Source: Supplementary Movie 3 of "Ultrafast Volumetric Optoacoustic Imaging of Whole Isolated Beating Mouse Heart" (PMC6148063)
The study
The authors build a volumetric optoacoustic tomography system (light pulses in, ultrasound out) to image whole, beating hearts taken from CD1 mice. The heart is kept alive by Langendorff perfusion: warm, oxygenated Tyrode's solution is pumped backwards through the aorta into the coronary vessels, and most blood is washed out.

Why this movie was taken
It follows selected planes through the mitral valve over time, to test imaging of deep structures without cardiac gating. No dye or label is used; brightness is the optoacoustic signal at 800 nm, from myoglobin and residual haemoglobin, and it also depends on how much light reaches each place (illumination is from below). The three panels are single cross-sections along x, y and z (left to right). The printed clock runs from 0.01 to 1 s over 100 frames, so about 10 ms per frame, matching the 100 Hz acquisition; the supplement's legend says 100 ms, which does not fit. Scale bar 5 mm; resolution about 150 µm.

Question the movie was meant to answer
What movement, if any, can be seen in the mitral valve planes as the heart beats, and what is its timing?

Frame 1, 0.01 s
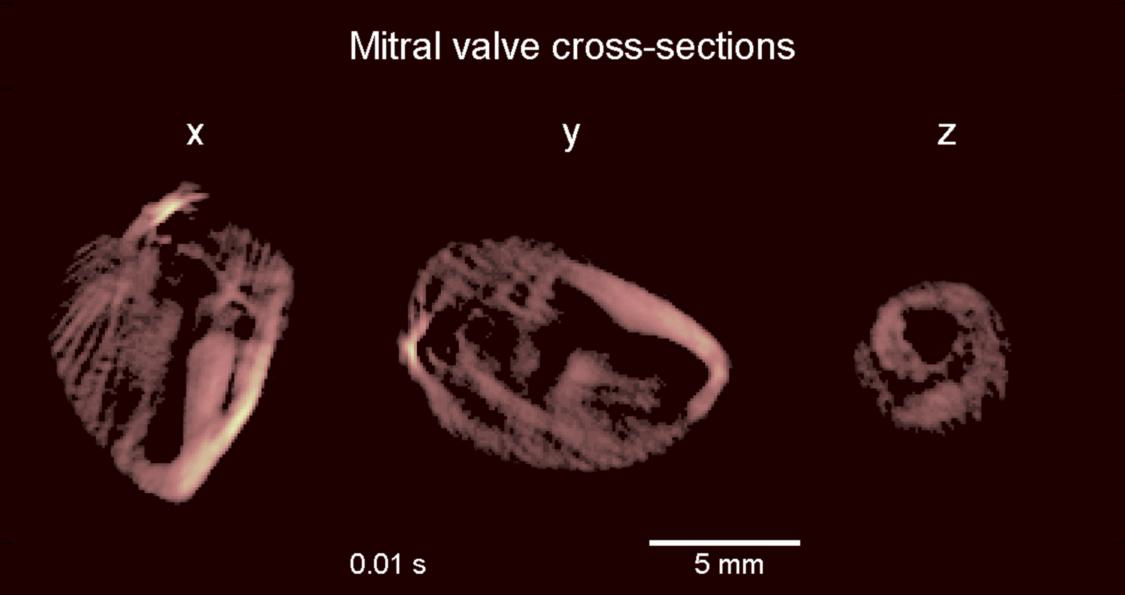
This is an isolated mouse heart whose ventricular muscle normally drives a pump cycle: cardiomyocytes shorten, pressure closes the mitral leaflets, and papillary muscles pull on the chordae to stop the leaflets turning back into the atrium; relaxation then lets the valve open. Here the coronaries feed the muscle from the aorta, so the left ventricle probably receives little fluid through the mitral valve, and leaflet motion may be weaker than in the body. The movie asks whether valve movement can be resolved within single beats.

Myoglobin-rich muscle outlines a left ventricular cavity that is dark because most blood has been washed out. In the x section, a thick, probably papillary muscle rises from the wall near the apex, and faint strands lead from its tip to a thin arched band near the base, plausibly chordae and a mitral leaflet. Leaflets are thin and carry little myoglobin, so at 150 µm resolution this identification is tentative. The brighter apex and one wall probably reflect light delivery as much as muscle content.

The cavity is open in both long sections, and the z section shows a ring around a lumen about 1.7 mm wide. That suggests a relaxed ventricle, but one frame cannot fix the phase or whether the valve is shut.

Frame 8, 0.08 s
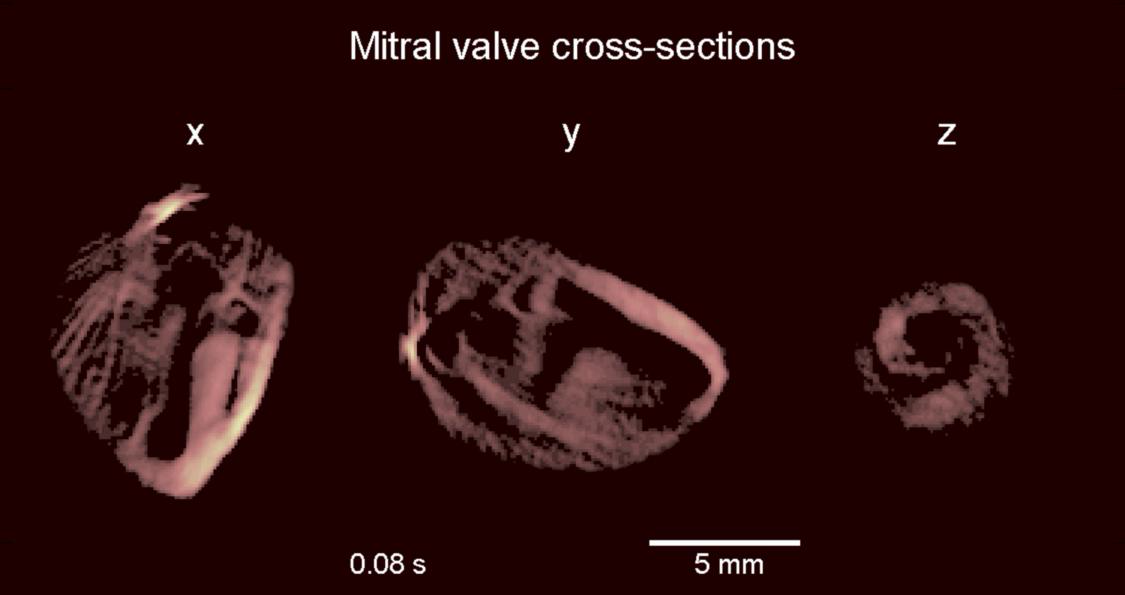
The ventricular wall thins, but this is not clearly relaxation. In y, the well-lit wall loses the thick bulge it pushed into the cavity, falling from about 1.5 to 1.2 mm by 0.08 s. Lengthening cardiomyocytes would thin a wall of nearly constant volume. Yet the heart does not lengthen: in x the apex draws about 0.1 mm toward the base by 0.04 s, near the resolution limit. In y the column crossing the cavity and the tissue mass beside it fill in, so the cavity does not visibly widen. Twisting that carries a thicker part of the wall out of the plane would explain the thinning as well, so the phase stays open.

At the basal end of the cavity, a band that was broken at 0.01 s becomes more continuous and acquires a sharper forked root. It is plausibly a mitral leaflet with its attachment moving into the plane, but its changing faint signal does not show whether the valve opened or closed. The papillary muscle stays in place, and the ring in z turns fainter and patchier, without a clear change in lumen size.

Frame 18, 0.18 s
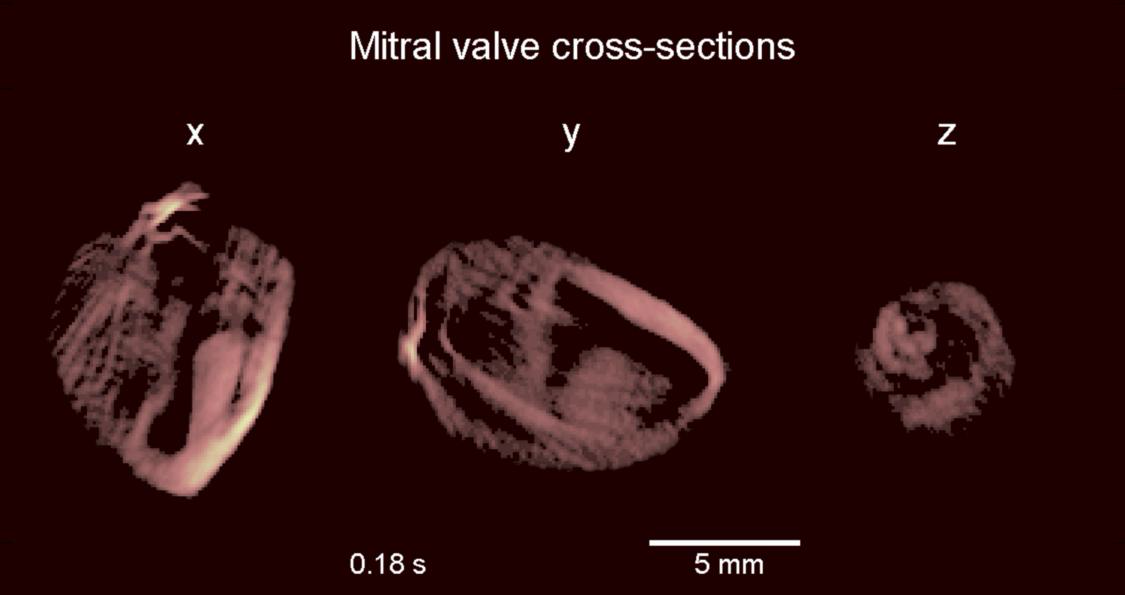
The mitral apparatus probably moves to a new position in a fast step between 0.11 and 0.13 s, then holds it to 0.18 s. In y, the forked stub at the basal end is nearly gone at 0.12 s, and by 0.13 s a smooth, continuous band curves along that end. In x, the arch over the cavity gives way to a thin strand nearer the base. In z, curled tissue enters the lumen between 0.12 and 0.13 s. A change within about 20 ms in all three planes suits thin leaflets thrown by a pressure reversal.

The ventricle moves with the valve in an order that suits contraction. The y wall thickens from about 1.15 to 1.35 mm by 0.15 s. The apex, farthest from the base in y at 0.13 s, then draws nearly 0.2 mm toward it by 0.18 s, with a shift of about 0.1 mm in x, while the wall thins again and the gap between papillary muscle and wall narrows. In hearts studied by other imaging, papillary muscles move toward the annulus and leaflets toward the atrium early in systole (PMC7272584). Closure is therefore favoured, but tilting of the heart or tissue entering the fixed planes is not excluded.

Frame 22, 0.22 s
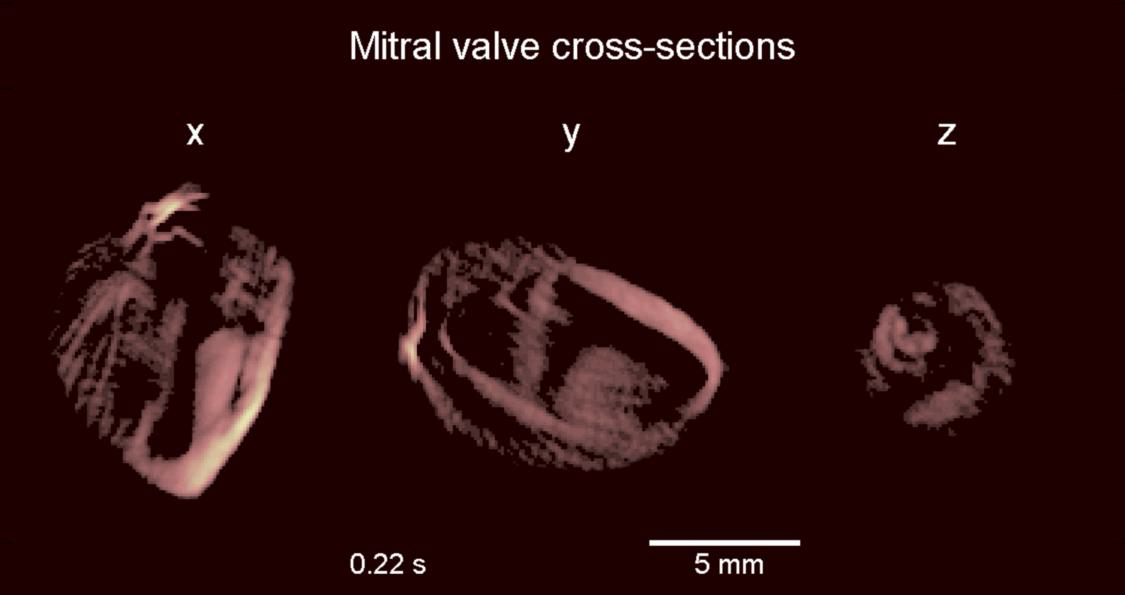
The mitral apparatus holds its new position from 0.18 to 0.22 s while the ventricle ends its shortening. The thin strand near the base in x, the curved basal band in y and the curled tissue in the z lumen all keep their places. The apex in y draws about another 0.1 mm toward the base, comes nearest at 0.21 s and perhaps starts back by 0.22 s. The well-lit wall thins slightly, and the papillary muscle stays close against the wall. These shifts are below the resolution, but they follow strong borders while the bright base stays still.

The mitral apparatus has therefore held its position for about 90 ms after a step of about 20 ms. In isolated mouse hearts the QT interval averages about 92 ms (PMC10663365), so one contraction can last this long. The hold still fits closed leaflets under ventricular pressure, although leaflets resting with little transmitral flow remain possible.

The faint bridge above the papillary tip breaks up after 0.20 s, but weak tissue signal fades in all three planes, so this probably reflects lower detectability rather than chordae moving.

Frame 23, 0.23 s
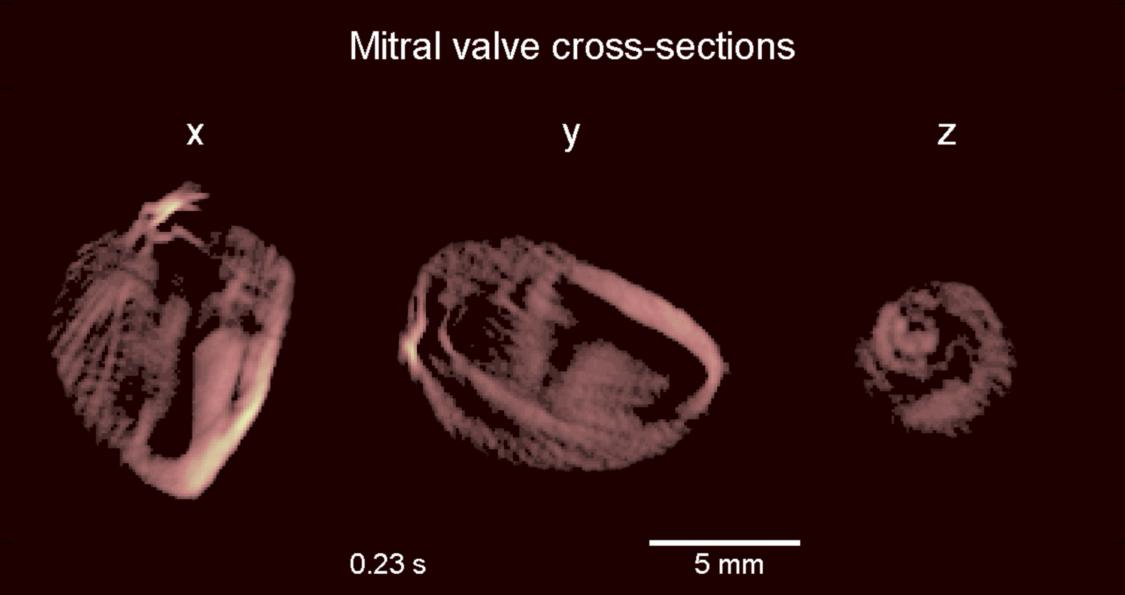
The mitral apparatus keeps its position, now about 100 ms after the fast step, while the ventricle may be starting to lengthen. The curved basal band in y and the strand in x stay in place, but the apex in y lies about 0.1 mm farther from the base than at 0.22 s. The start of relaxation would move it this way before the leaflets respond, because they stay shut until ventricular pressure falls below atrial pressure. Stronger signal also pushes borders outward in this frame, so part of the shift may not be movement.

Most of what changes within this 10 ms is how much weakly absorbing tissue is detected. Poorly lit muscle fills in across all three planes at once, the column crossing the y cavity gains a ragged fringe, and the curled tissue in the z lumen looks more like a closed ring. Myoglobin content could not change that fast, so a shift in light energy or display threshold is the likelier cause. This supports reading the earlier fading as lost detectability, and the more complete z ring is not by itself evidence of coaptation.

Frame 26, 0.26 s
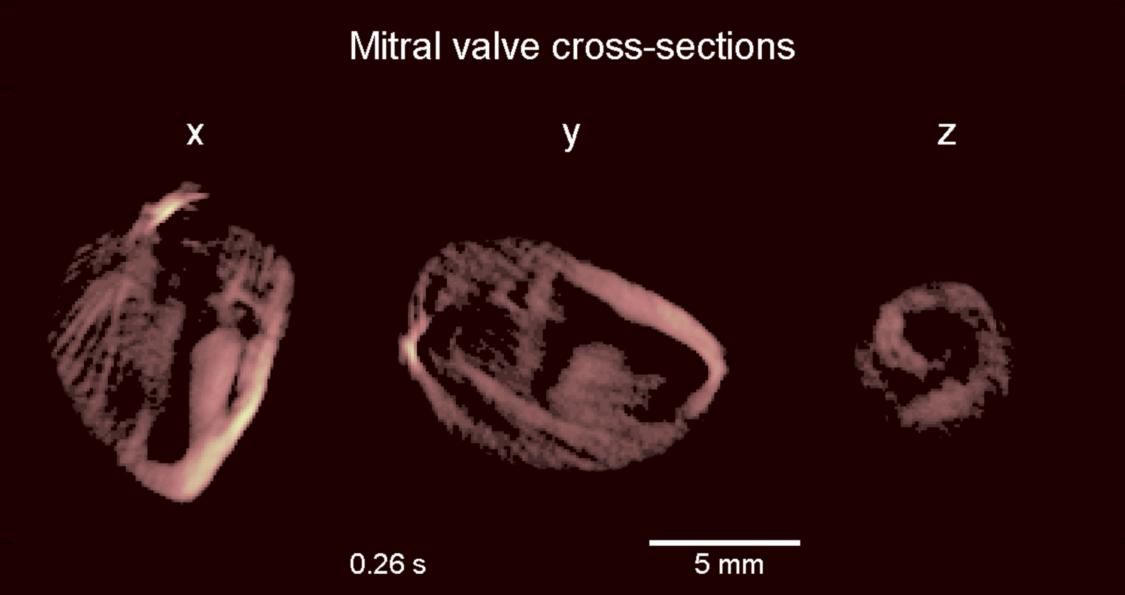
The mitral apparatus probably makes a second fast move, ending a hold of about 110 ms, and the ventricle lengthens as it does so. At 0.24 s its position is unchanged, but at 0.25 s the curved band in y becomes more angular, the strand near the base in x flattens and most of the curled z tissue is gone. By 0.26 s only a short broken stub remains in y, the x strand is barely detected, and the z lumen is open. This resembles the arrangement before the first step, so it looks like a return, about 130 ms after that step.

Fading alone is unlikely: poorly lit muscle already thinned at 0.24 s while the z curl persisted, so the curl was probably real tissue.

In x the apex moves about 0.1 mm away from the base between 0.24 and 0.26 s, and the papillary muscle begins to separate from the wall, while the y wall thickens little. A ventricle that lengthens as the leaflets switch back suits relaxation with valve opening, the reverse of the first step. Tilting or tissue sliding through the fixed planes could contribute, so this is a preference rather than a demonstration.

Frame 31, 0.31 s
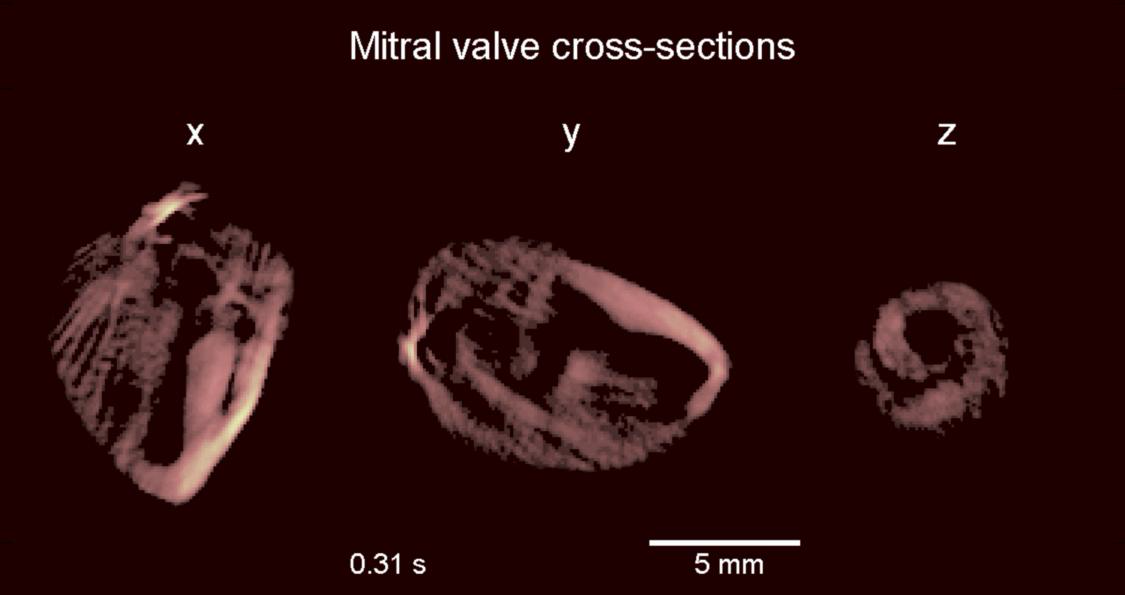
The ventricular wall thickens about 20 ms after the mitral move, but the rest of the heart does not look contracted. In y, the well-lit wall grows from about 1.2 mm at 0.26 s to 1.5 mm at 0.30–0.31 s and bulges into the cavity. Meanwhile the apex in x reaches its farthest point from the base so far, about 0.25 mm beyond its place at 0.21 s, and the gap between papillary muscle and wall widens. In y, the tissue mass in the cavity shrinks and the crossing column breaks by 0.29 s. Shortening cardiomyocytes would thicken the wall, but they should also shorten the heart and thicken the papillary muscle. A ventricle that recoils or fills, untwisting a thicker part of its wall into the plane, fits better. Through-plane motion is a recognised problem for wall-thickness measurement in fixed planes (PMC7853831).

The arch near the base reappears in x at 0.28 s and the z lumen stays open, which would suit leaflets hanging open into the ventricle, though their edges are not resolved.

The bulge and arch resemble 0.01 s, suggesting one cycle of roughly 0.3 s, about 200 beats per minute, still to be confirmed by a repeat.

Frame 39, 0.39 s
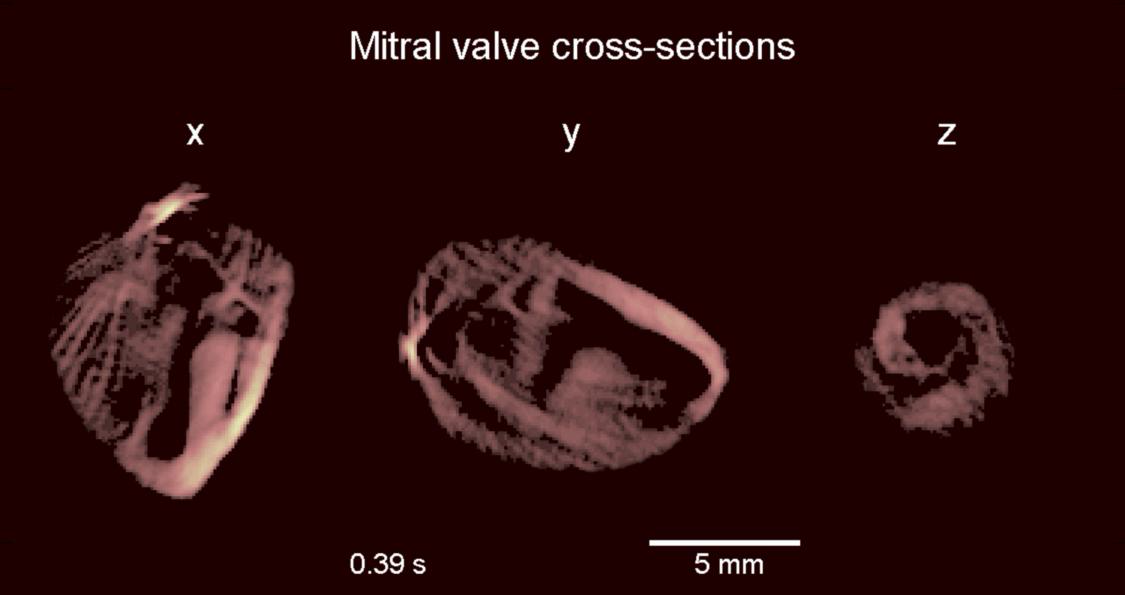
The ventricular wall thins after a bulge of roughly 70 ms, and again the heart does not lengthen as it does so. In y, the well-lit wall stays near 1.5 mm through 0.34 s, starts to flatten at 0.35 s and is about 1.2 mm by 0.39 s. The tissue mass in the cavity becomes broader and rounder and the crossing column rejoins, reversing their change at 0.28–0.29 s. In x, the apex draws nearly 0.2 mm toward the base by 0.36 s and then stays there. Simple relaxation would thin the wall and lengthen the heart, so the muscle is more probably twisting or sliding back through this plane, perhaps settling after an elastic recoil. Some filling-in of weak tissue reflects better detection.

This repeats the thinning seen by 0.05 s, which also came with a small apical shift, and supports a cycle of about 0.3 s.

The mitral apparatus makes no comparable fast step: the forked stub persists in y, and the z lumen stays open with only a slight change in its inner edge. If the cycle holds, the next step should come at about 0.41–0.45 s.

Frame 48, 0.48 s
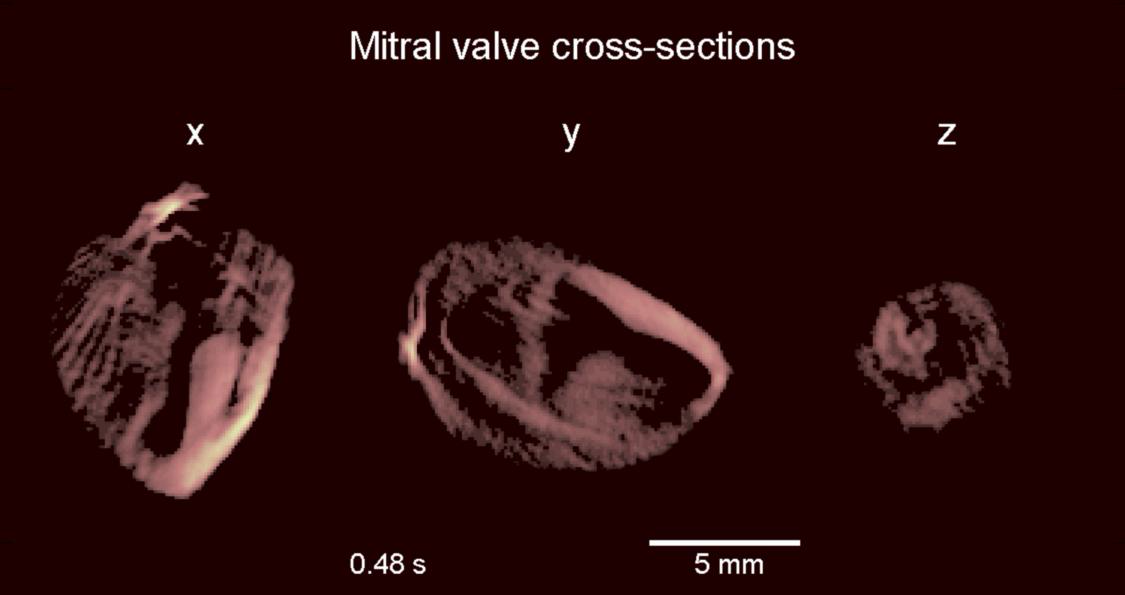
The mitral apparatus repeats its fast step between 0.44 and 0.47 s. In y, the forked stub loses its prong at 0.45 s and the smooth basal band stands by 0.46 s. For that one frame the z lumen holds a compact round knot, about 1.2 mm across, inside a partial ring. At the same moment a smooth arch runs close to the base in x, and a short prong rises beside the bright basal attachment in y. By 0.47–0.48 s the knot has opened into curled tissue and the arch has become a bent strand. A leaflet bulging through the z plane could look like this, but chordal or other tissue is possible. The step comes about 0.34 s after the one at 0.11–0.13 s, roughly 175 repeats per minute, so my 0.3 s estimate was too short.

The ventricle lengthens first: from 0.41 to 0.46 s the apex moves about 0.1 mm from the base in x and y, as late filling or atrial contraction would do, though this is near the resolution limit. The y wall then thickens from about 1.15 to 1.35 mm by 0.48 s, and the gap beside the papillary muscle narrows. Lengthening, valve step and thickening in that order suit a contraction pushing the leaflets shut; the direction is still inferred, not seen.

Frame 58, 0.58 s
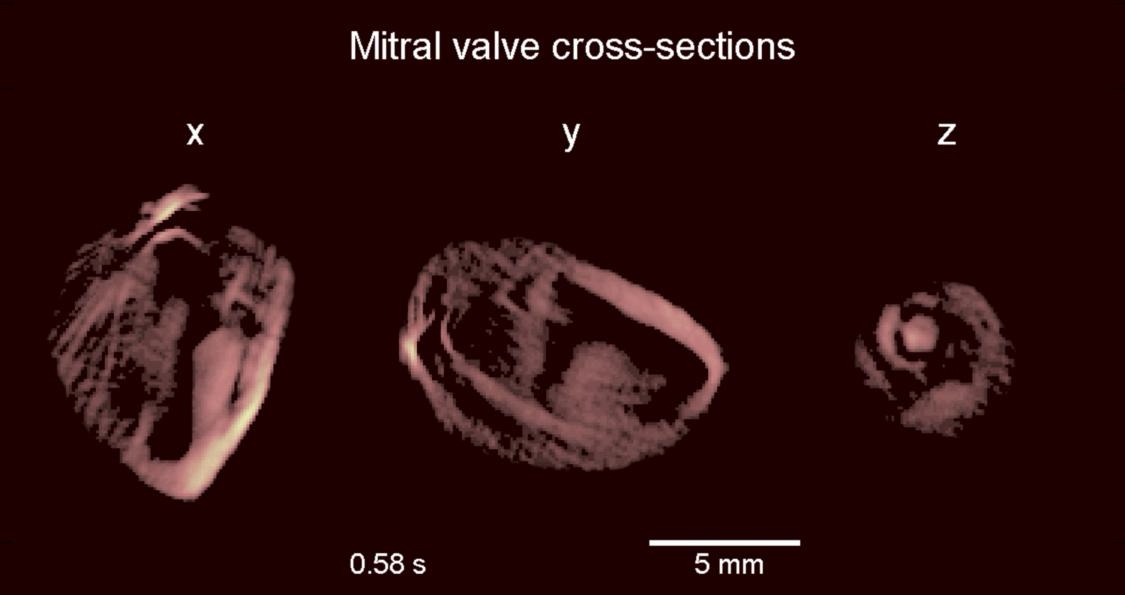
The ventricle shortens and begins to lengthen again while the mitral apparatus holds its position, and the valve region starts back at the end. From 0.48 s the apex draws about 0.3 mm toward the base in y and 0.1 mm in x, comes nearest at 0.53–0.55 s and has recovered about half of the y shift by 0.58 s. At the shortest point the papillary muscle lies close against the wall, tissue fills much of the y cavity, and the y wall has thinned from about 1.35 to 1.05 mm. The bright base does not move, so contraction followed by early relaxation is likelier than drift, though tilting of the apex could add to it. A similar shortening followed the first step.

The basal band in y and the curled z tissue change little until 0.57 s. At 0.58 s the curl condenses into a compact round knot inside a partial ring, the x strand becomes a continuous arch, and a prong reappears beside the basal attachment in y. This is the arrangement of 0.46 s, now met in the reverse direction, so the tissue probably retraces its path. The return begins about 120 ms after the step, when a 0.34 s cycle predicts it. The knot may be a folded leaflet or chordal tissue; it does not prove closure.

The heart shortens once per repeat although the y wall thickens twice, so about 175 beats per minute is likelier than twice that rate.

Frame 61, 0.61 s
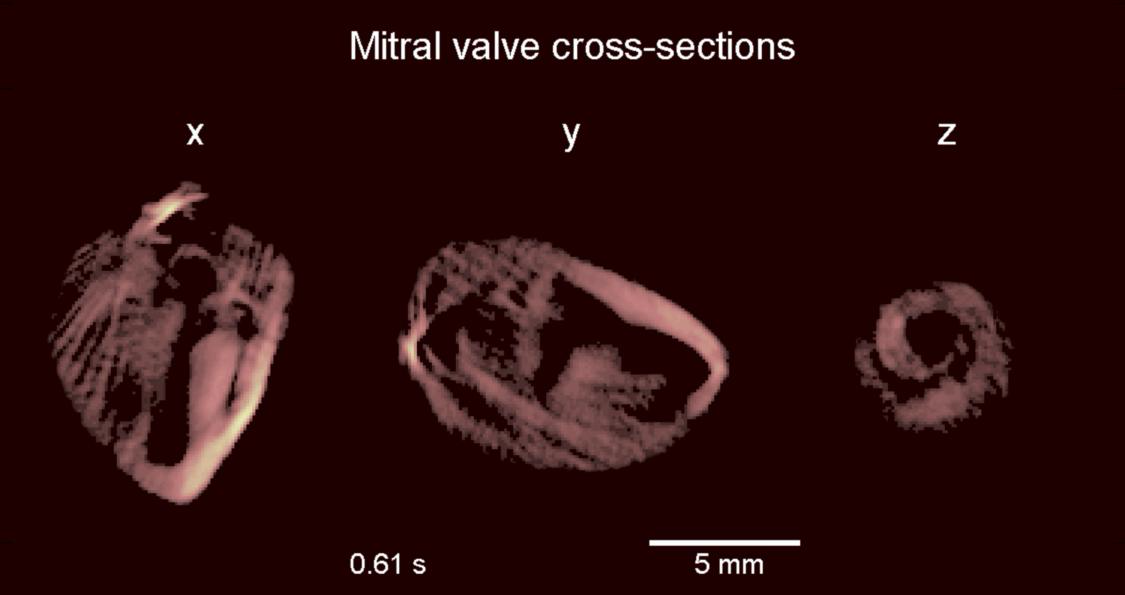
The mitral apparatus completes its return move while the ventricle goes on lengthening, and the wall begins to thicken just after. By 0.59 s the knot has left the z plane, so tissue probably crossed it within about 10–20 ms, leaving the lumen open. In x, the arch near the base breaks up at 0.59 s and a fainter one appears deeper in the cavity by 0.60 s. Leaflets swinging from the annulus into the ventricle would move this way.

In y, the wall is still slim at 0.59 s, then reaches about 1.3 mm by 0.60–0.61 s while the tissue mass in the cavity shrinks, as at 0.28–0.29 s. The apex in x moves about 0.1 mm farther from the base over the same frames, so this thickening again comes with a lengthening heart. Recoil or filling with twist through the plane therefore fits better than contraction.

The order matches the earlier return and supports a repeat of about 0.33 s. Opening is the favoured reading, but pressure was not measured and the leaflet edges are not resolved.

